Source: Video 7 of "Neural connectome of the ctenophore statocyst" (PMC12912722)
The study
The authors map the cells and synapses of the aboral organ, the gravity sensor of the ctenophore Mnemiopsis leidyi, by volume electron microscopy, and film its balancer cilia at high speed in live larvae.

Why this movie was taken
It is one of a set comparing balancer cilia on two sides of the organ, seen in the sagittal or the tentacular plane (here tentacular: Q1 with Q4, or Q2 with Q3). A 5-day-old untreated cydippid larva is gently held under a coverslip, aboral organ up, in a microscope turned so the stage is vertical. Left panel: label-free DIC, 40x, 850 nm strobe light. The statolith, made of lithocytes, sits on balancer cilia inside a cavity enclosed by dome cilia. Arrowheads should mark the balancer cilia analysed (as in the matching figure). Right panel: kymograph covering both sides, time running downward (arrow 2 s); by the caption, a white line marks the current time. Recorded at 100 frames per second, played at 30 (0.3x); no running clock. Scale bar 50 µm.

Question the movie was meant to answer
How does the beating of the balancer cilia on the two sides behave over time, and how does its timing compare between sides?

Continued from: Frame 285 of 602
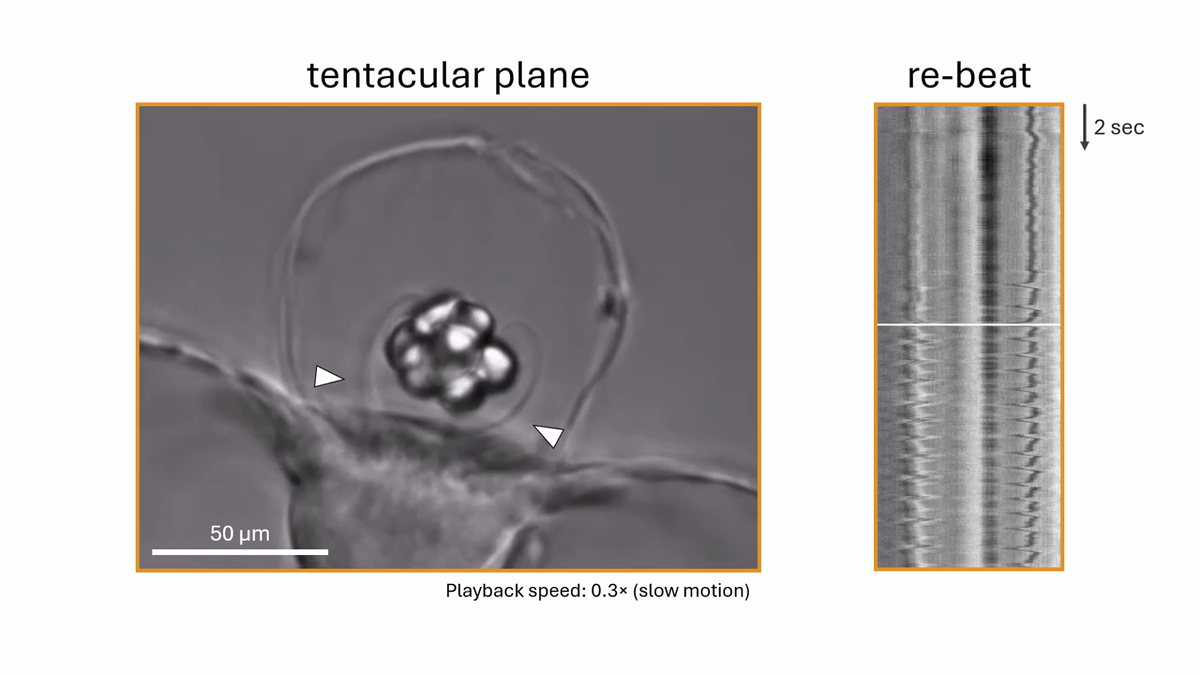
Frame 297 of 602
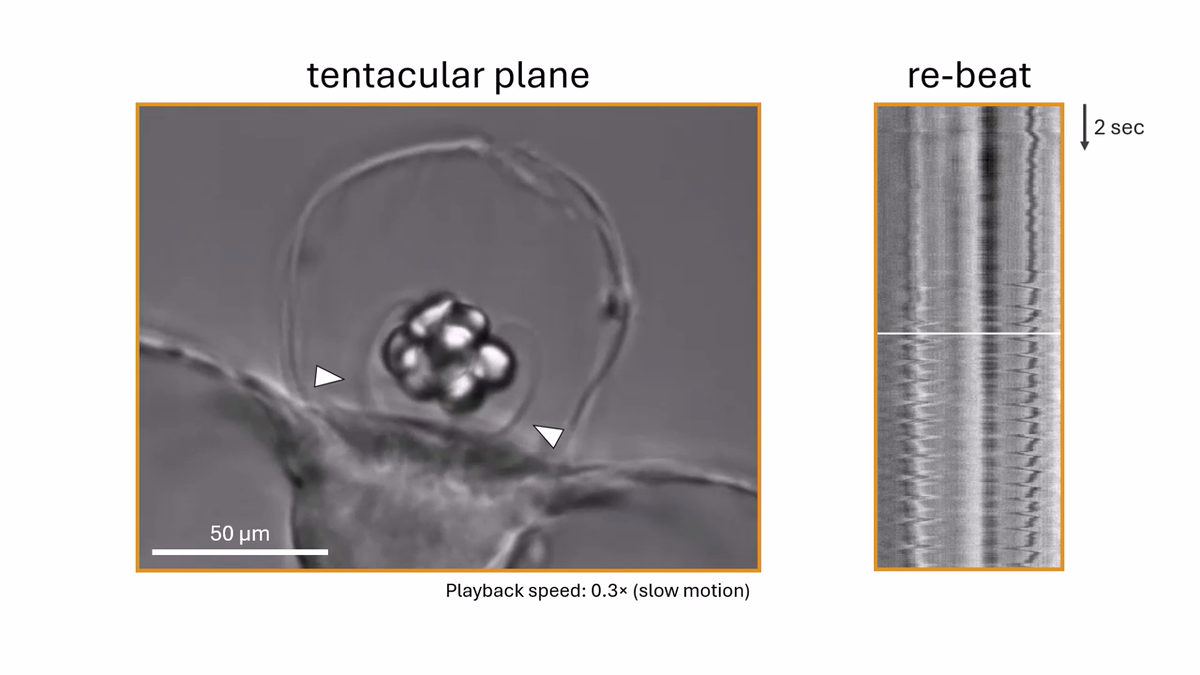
The balancers on both sides are recovering from their nearly simultaneous strokes. Near the lower arrowhead the arch swings back out by about frame 289, passing its resting place by roughly 1.5 µm before easing inward again. The opposite arch returns outward over about the same frames. By frame 297 both hold their bends and neither makes a new stroke.

Return within about four frames (0.04 s at the stated rate), followed by a longer hold, supports intermittent firing of a pacemaker rather than continuous swinging. The lithocyte cluster drifts back by about 1 µm as the strokes end, over about ten frames, so its displacement was elastic and transient and outlasted the strokes themselves. The coincidence of this beat fits shared neural drive, but the moving statolith keeps mechanical coupling possible. One shared beat does not yet show whether the two groups keep a common rhythm.

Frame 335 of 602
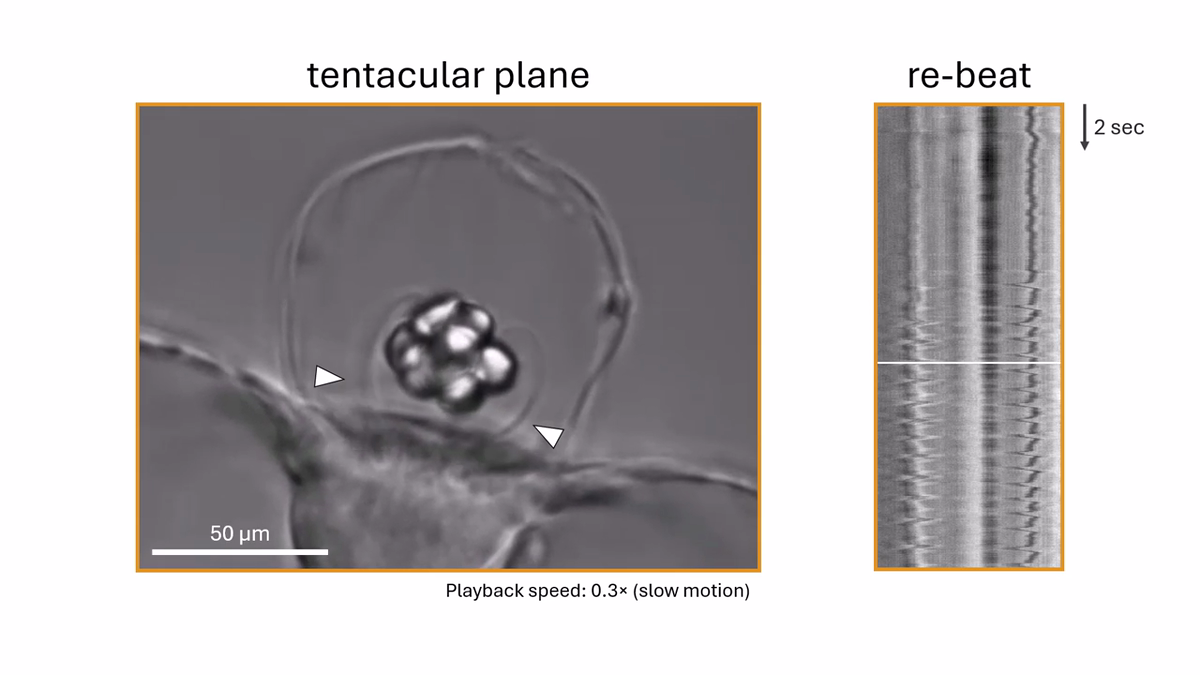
The balancers on both sides now beat repeatedly, but they have begun to drift apart. Near the lower arrowhead the arch flicks inward at about frames 304 and 324, about 20 frames apart, or 5 beats per second at the stated recording rate. The opposite group strokes at about frames 307 and 333, some 26 frames apart, or nearly 4 per second, and is returning from that second stroke at frame 335 while the other cilium holds its resting bend. The opposite side thus lags by about three frames in the first pair and nine in the next, close to half a cycle.

A different interval on each side suggests that each balancer group follows its own pacemaker after release from arrest, rather than one signal triggering every beat in both. A shared release from arrest would remain compatible with this.

The lithocyte cluster again shifts by about 1 µm away from the opposite balancers at frames 333 to 335. The load is therefore moved without locking the two groups in step.

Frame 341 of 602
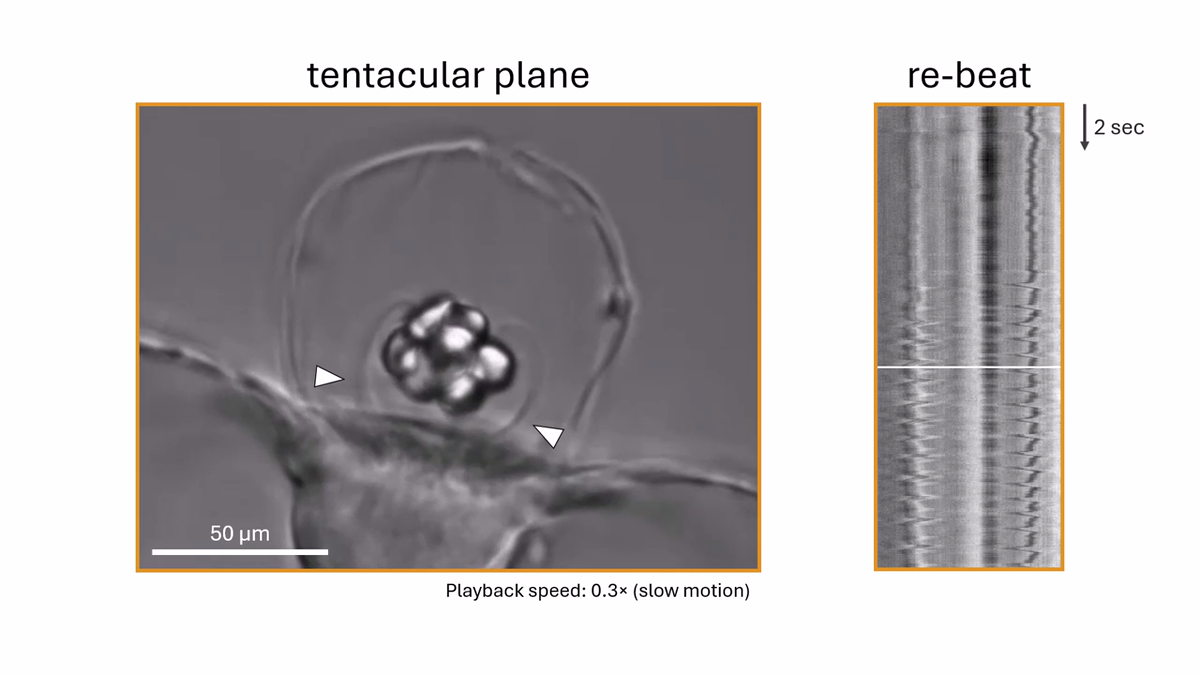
The balancers opposite the lower arrowhead complete the stroke seen at frame 335 and return to their resting bend. Their arch is back outward by about frame 339, within about 0.04 s at the stated recording rate, then holds there through frame 341. The stroke and return are brief next to this group's roughly 26-frame cycle, so these balancers, like those near the lower arrowhead, spend most of each cycle holding a bend. The cilium near the lower arrowhead stays close to its resting arch, between two strokes of its own.

The lithocyte cluster drifts back by about 1 µm toward the opposite balancers. Across this group's strokes the cluster typically starts moving with the inward flick and is still displaced when the cilia have returned, so the cilia move first and the load follows, probably slowed by viscous drag and the compliance of the other cilia. The statolith therefore seems to yield to the beat rather than trigger it, although its small rebound could still feed back on the balancers' mechanosensitivity.

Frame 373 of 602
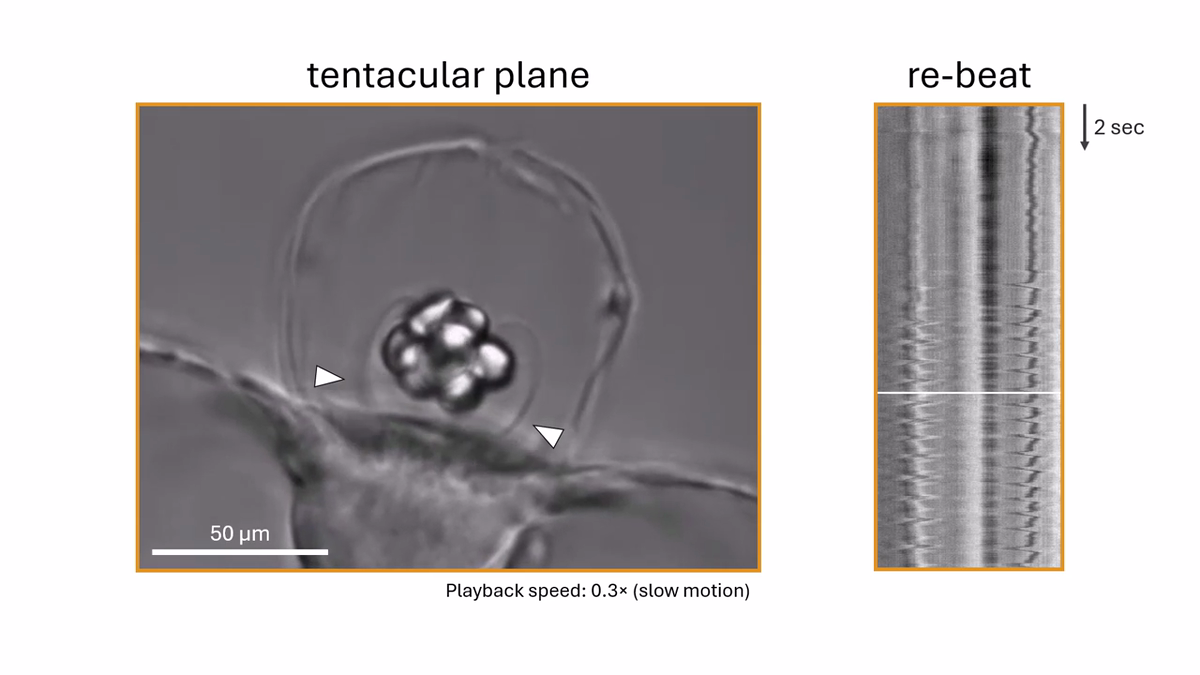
The balancers on the two sides now beat out of step. Near the lower arrowhead the arch flicks inward at about frames 344 and 368. The opposite group makes one stroke, at about frame 357, near the middle of that interval and 24 frames after its last. What began as a shared beat has become almost alternating, as expected of two pacemakers running at different rates. Tight stroke-by-stroke control from one neural source is therefore unlikely here.

The lithocyte cluster is pushed about 0.8 µm away from the opposite balancers by their stroke and comes back within about ten frames. It returns while the other group makes its own stroke at frame 368, which may help push it back, but its elastic recoil alone could do the same.

After frame 361 the body wall sinks by about 1 µm on both flanks, the reverse of the lift during the arrest and smaller. It does not interrupt beating on either side.

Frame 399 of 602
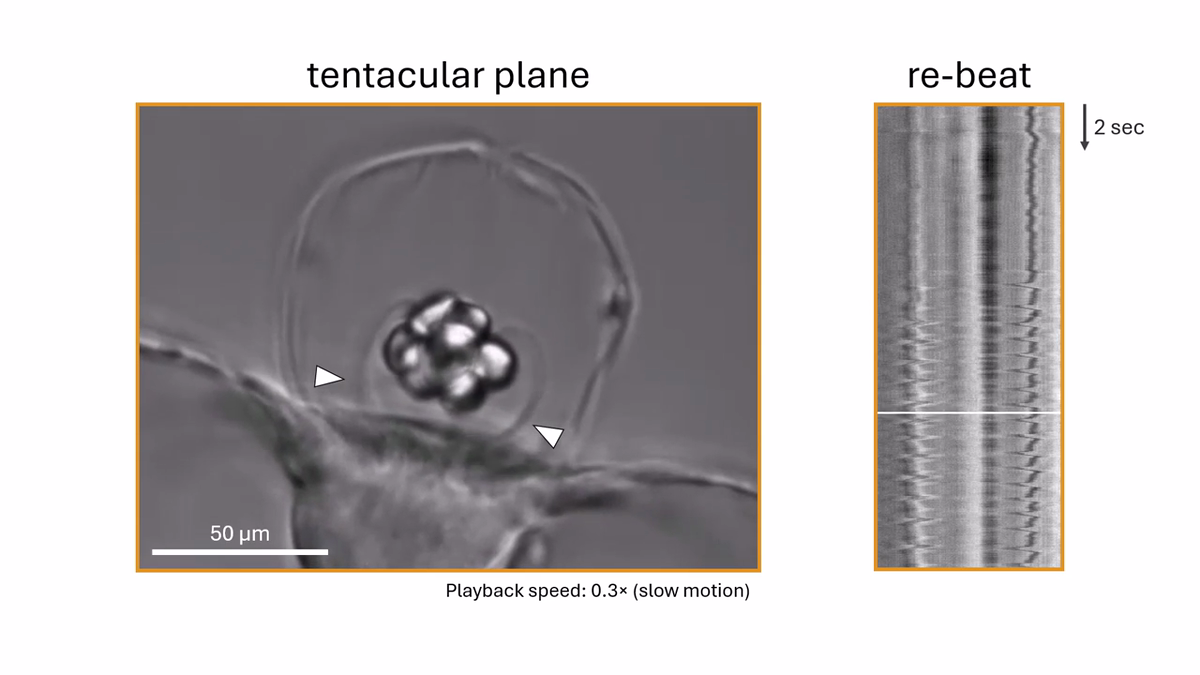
The balancers on both sides strike almost together again, at about frames 386 and 387. The opposite arch is drawn in at frame 385 while the cilium near the lower arrowhead flicks inward at frame 387, and both are back near their bends by about frame 393. This is a realignment rather than a held lock: the lower-arrowhead group waited about 19 frames since its last stroke and the opposite group about 29, so the faster group has gained a whole beat since the near-coincidence around frame 283. Two pacemakers with different periods should come into step from time to time in this way.

The lithocyte cluster moves about 1 µm away from the opposite balancers by frame 391, then eases most of the way back by frame 399, so the push from that side still shows when both groups strike at once.

The body wall reaches its lowest point around frame 379 and recovers by frame 399. The two beat intervals ending around it differ in opposite directions from their usual length, so it gives no clear sign of resetting both pacemakers.

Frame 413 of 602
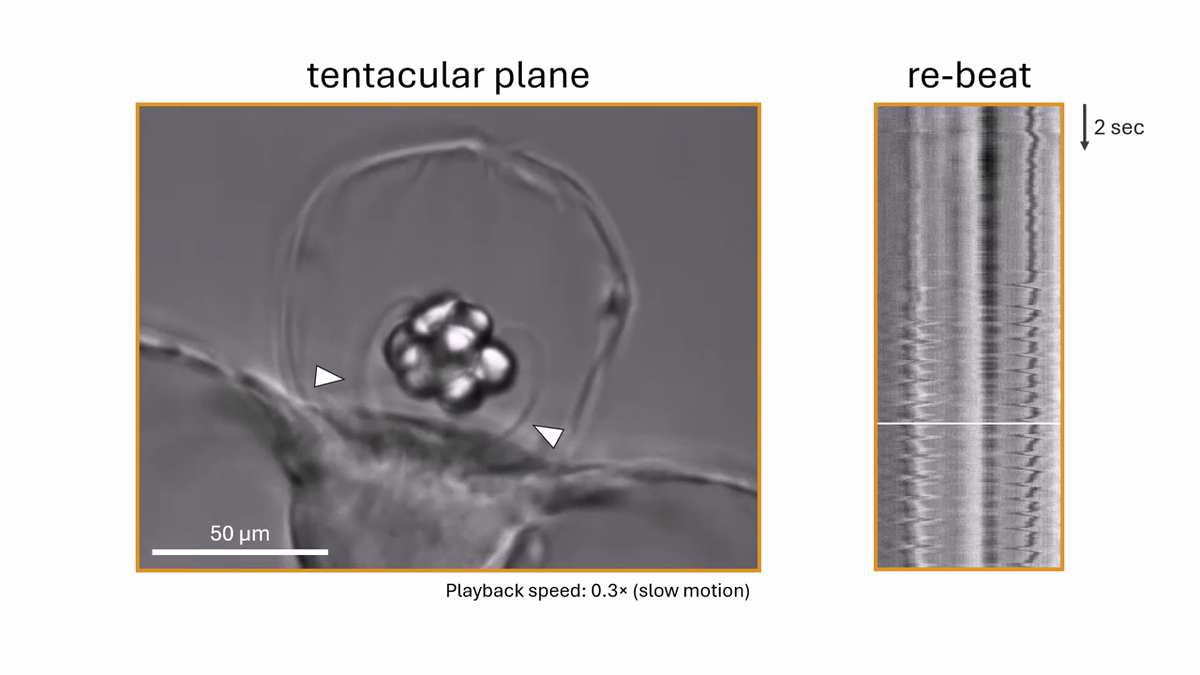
The balancers on both sides beat nearly together a second time in a row. Near the lower arrowhead the arch is drawn in toward the floor beneath the statolith at about frame 408 and is returning by frame 411. The opposite arch moves inward at frame 409 and is still recovering at frame 411. The lag is only a frame or so. The last intervals were about 21 and 23 frames, closer than usual, so the two rhythms stay near each other for this cycle. Stroke and return again fill only a small part of each cycle.

A short spell of near-coincidence can arise when two independent pacemakers happen to have similar intervals, and it can also reflect weak coupling that pulls them together for a while. The lithocyte cluster shifts by about 0.4 µm away from the opposite balancers, less than for many of their strokes. Simultaneous pushes from the two sides might partly cancel, though the equally well-matched beat near frame 386 moved it about 1 µm.

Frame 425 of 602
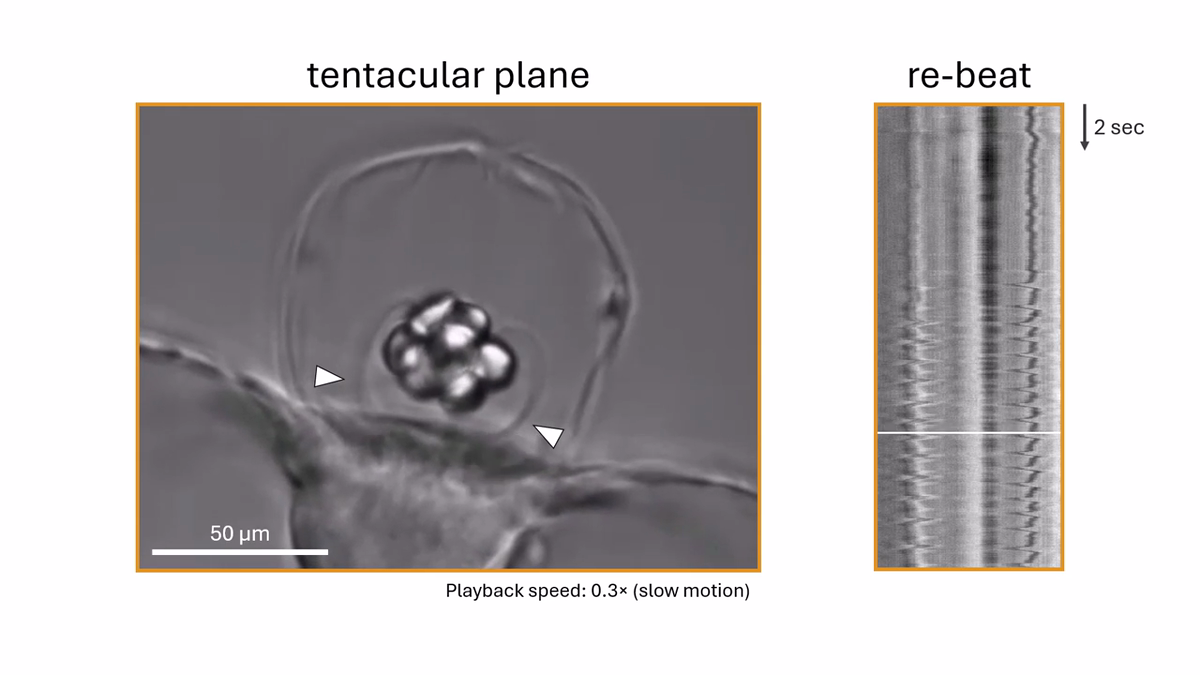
The balancers on both sides are in the holding phase between beats. Over these 12 frames (0.12 s at the stated recording rate, about half a cycle) neither arch makes a stroke. The arch opposite the lower arrowhead settles outward by up to about 1 µm, mostly within the first few frames, as it ends its stroke of frame 409. The cilium near the lower arrowhead keeps its curve, changing only by a slow easing inward.

Both sides share a quiet part of the cycle because their last strokes coincided, but silence on both sides is a weaker test of synchrony than matched strokes. Motor activity is probably held low until the next pacemaker event, as in the long arrest but far more briefly. The lithocyte cluster moves by no more than about 0.5 µm, easing back toward the opposite balancers, so the load is nearly steady during the hold.

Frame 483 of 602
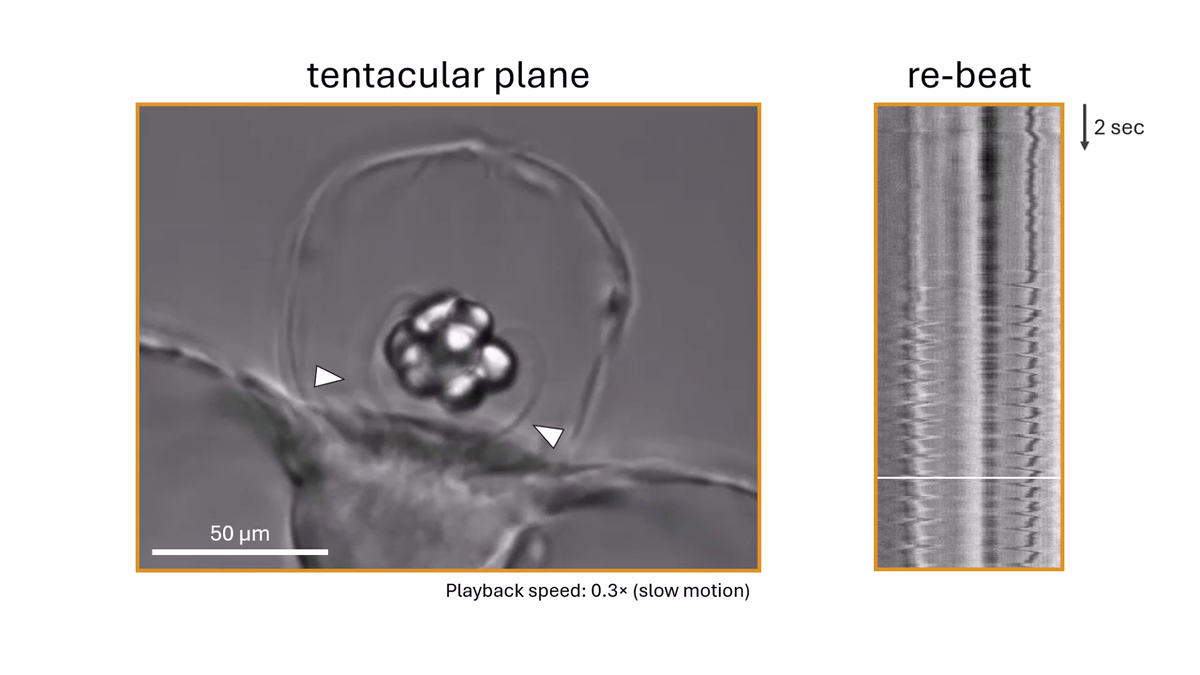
The balancers on both sides keep pacing but slip apart again. Near the lower arrowhead the arch flicks inward at about frames 428, 450 and 470, 20 to 22 frames apart. The opposite group strokes at about frames 431, 454 and 481, with gaps of 23 and then 27 frames, and is ending that last stroke at frame 483. Its lag therefore grows from about 3 frames to 4 and then 11, half a cycle of the other side. Two or three close beats give way to opposition, as they did after frame 283.

The lithocyte cluster is pushed about 0.8 µm away from the opposite balancers at frame 483, when they strike alone, but moves little or even the other way at their stroke near frame 454. The load therefore does not receive the same push every time, and its movement does not hold the two groups in step.

Between its strong strokes the opposite trace shows weaker flickers near the base of the arch. The arch itself does not swing, so these are probably passive or from another cilium, not full beats.

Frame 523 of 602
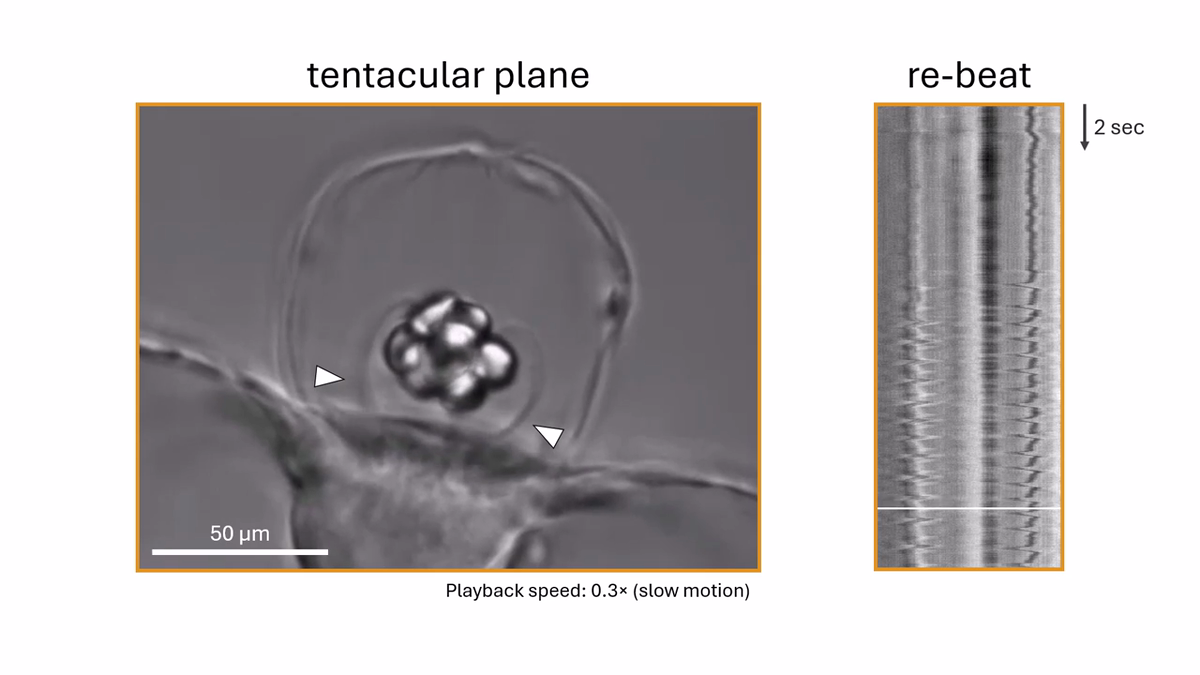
The balancers opposite the lower arrowhead finish the stroke seen at frame 483, returning to their bend by about frame 489, and make one further stroke at about frame 507. Near the lower arrowhead the cilium beats twice in the same time, at about frames 490 and 509. The last strokes of the two sides fall within two frames of each other, yet the group near the lower arrowhead has gained another beat to reach that match. Intervals of about 19 to 20 frames on one side and 26 on the other, roughly 5 and 4 beats per second at the stated recording rate, show two rhythms that persist without slowing into arrest.

The lithocyte cluster swings by about 1 µm in this interval. It moves back toward the opposite balancers after the lone stroke near frame 490 and is pushed the other way as the opposite group strikes near frame 507, then eases back. Each displacement recovers, leaving the average load similar. The statolith therefore reports both groups' work without forcing a common timing.

